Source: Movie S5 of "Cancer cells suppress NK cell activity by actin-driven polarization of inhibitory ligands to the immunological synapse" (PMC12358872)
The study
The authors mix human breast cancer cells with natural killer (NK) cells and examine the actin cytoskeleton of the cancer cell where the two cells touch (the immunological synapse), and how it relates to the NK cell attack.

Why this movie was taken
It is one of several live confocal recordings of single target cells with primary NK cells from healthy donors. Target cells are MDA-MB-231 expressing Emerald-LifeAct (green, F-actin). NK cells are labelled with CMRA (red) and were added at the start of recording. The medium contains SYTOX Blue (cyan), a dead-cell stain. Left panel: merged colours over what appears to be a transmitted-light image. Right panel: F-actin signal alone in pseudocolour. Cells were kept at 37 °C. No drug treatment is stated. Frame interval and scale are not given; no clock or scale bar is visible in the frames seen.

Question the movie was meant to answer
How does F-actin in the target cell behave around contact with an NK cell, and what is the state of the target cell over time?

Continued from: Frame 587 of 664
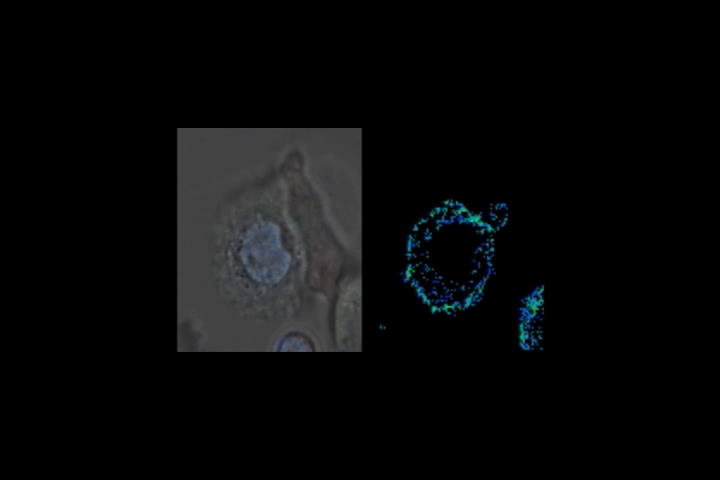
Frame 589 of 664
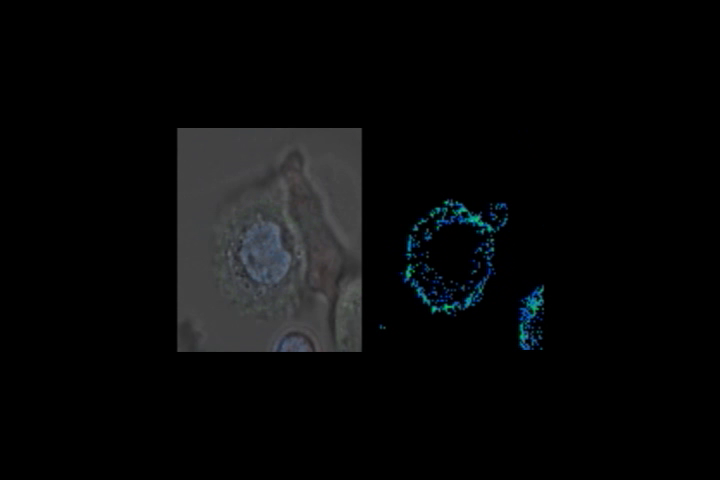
Neither the target nor the NK cell visibly changes: the NK cell still stretches along the target's flank, the sparse LifeAct ring and the small piece on the NK side are the same, and SYTOX Blue still fills the notched nucleus. Even the speckle of the LifeAct signal repeats exactly, so these frames almost certainly show one recorded time point held on screen. The stillness therefore cannot show that the NK cell has stopped crawling or that the target's actin is stable, and it does not help decide between a dragged remnant and residual actin assembly. The next recorded step can test this: a remnant being dragged should shift with the NK cell, while residual assembly could add signal where nothing is pulling.

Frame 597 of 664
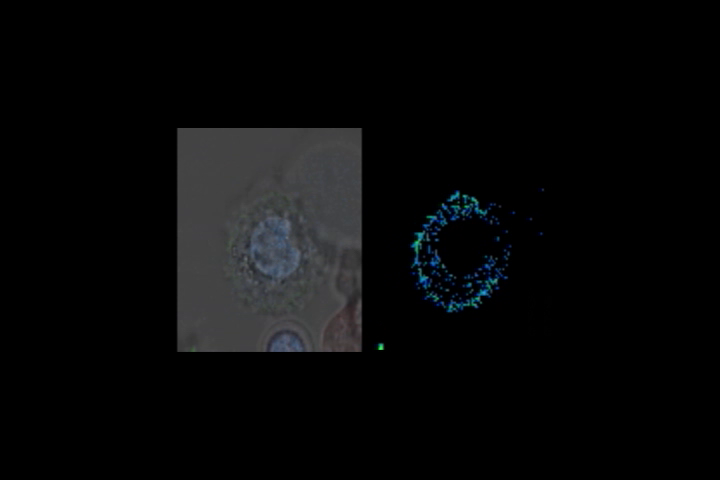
The NK cell has released the target's flank, and the dying cell relaxes back toward its earlier shape. In one recorded step, the target body and its SYTOX-positive nucleus shift back toward the balloon, which regains its rounded form without having burst. A CMRA-labelled cell now lies below the balloon with a pale stalk trailing toward it. It is probably the same NK cell crawling on with its rear still behind it, although a different cell could have arrived during the step.

The LifeAct band at the shoulder disperses, the ring reopens beside the balloon, and the small piece on the NK side disappears, perhaps carried off or out of plane. Reversal as the load lifts favours passive pushing and folding of an actin remnant over new assembly, though a focus change could contribute. The gap's closure was therefore temporary, so I gave up the lasting-gap picture too readily. Nuclear SYTOX Blue persists, so nothing suggests the membrane has resealed.

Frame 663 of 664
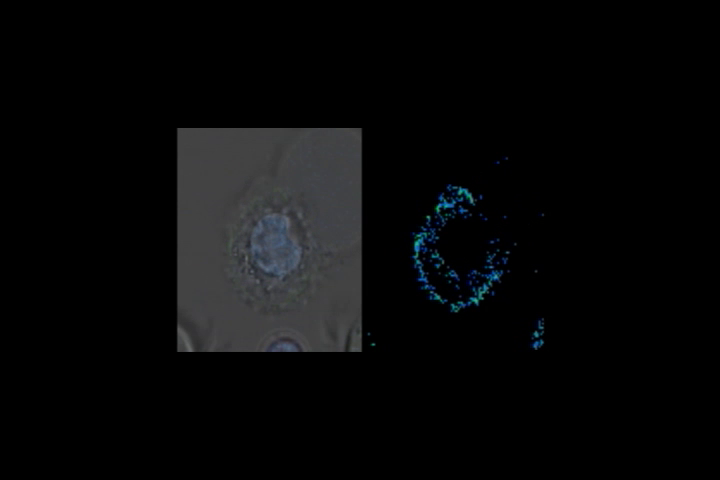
With the NK cell gone, the target ends the recording as a permeable cell that shows no recovery. The CMRA-labelled cell leaves within the first two recorded steps, and the LifeAct shell settles again into an open crescent facing the balloon. Its brightest patches, at the top and on the far flank, stay in place while only the finer speckle flickers. This favours a passive actin remnant that was pushed and sprang back, although slow turnover could go unseen.

The balloon gradually reaches farther from the cell body without an actin rim or visible rupture, until part of it leaves the field. It may be relaxing after the NK cell's push or still taking up water, so whether the earlier near-plateau was complete stays open. SYTOX Blue remains in a notched, unfragmented nucleus whose size no longer changes. Together with dye entry at the first bleb, this fits lytic death better than apoptosis with secondary leakage, though granzymes may have acted too.

The SYTOX-positive second NK cell drifts away without touching the target, while a LifeAct-positive neighbour edges into view.

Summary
The NK cell kills by contact, probably by releasing perforin and granzymes, while the tumour cell's actin cortex supports its membrane and could shape its response. Times are frame numbers, as no clock is shown. The target begins with a continuous, uneven LifeAct cortex (21). A CMRA-labelled NK cell touches it by 49 and broadens its contact by 69, with no actin accumulation there. Reporter abruptly spreads through the cytoplasm (79). At 97, five recorded steps after the NK body touched, the target blebs beside the contact and a faint SYTOX Blue tint first appears in its nucleus. Actin builds up on the NK-facing side and around the bleb (107), then is lost (117), while dye keeps entering (137, 155). By 185, a new bleb lacks a LifeAct rim; it swells into a balloon before and after the NK cell leaves (by 251). The nucleus contracts to about half its stained area in the plane between about 203 and 597, as SYTOX Blue deepens. Another NK contact deforms the dying cell (587), and it springs back (597). At 663 it remains permeable, with a sparse actin crescent.

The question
The movie answers largely. F-actin does not gather at the early contact (49, 69). It redistributes across the cell (79), thins near the NK cell (97), then briefly concentrates on the NK-facing side (107), but only after the membrane has begun to leak, before dispersing (117). Later, actin is lost mainly beside the contact, where the balloon forms (185, 233). The target therefore shows no lasting synaptic actin accumulation and goes from intact (21–89) to leaking (from 97) soon after contact. Dye entering with the first bleb favours lytic injury over late leakage from apoptosis, without excluding granzyme action. One cell in one plane, without scale or interval, cannot show that lacking stable synaptic actin caused its death.

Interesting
1. LifeAct redistributes cell-wide within a single recorded step (79), two steps before dye appears (97). A calcium pulse through perforin lesions could activate INF2; in other cells this actin reset also follows membrane perforation and reverses within about two minutes (PMC5140269). Here the cytoplasmic signal persists, so lasting cortical disassembly is also possible. I am confident of the change, less so of the cause, since focus could contribute. Image calcium in 3D, use perforin-deficient NK cells and deplete INF2.

2. The target can still build an actin rim around its first bleb while leaking (107), but the later bleb never gains one and becomes a balloon (185–315). Failed cortical repair may let osmotic swelling take over. The sequence is clear; the mechanism is a guess. Add osmotic protectants of different sizes, block caspases or gasdermin E, and image a membrane marker.

3. The permeable cell keeps an actin crescent that deforms under an NK cell and springs back (587–597). A stabilised, elastic remnant is moderately likely; residual assembly remains possible. Test turnover by photobleaching and latrunculin, and stiffness by micropipette or atomic force indentation.

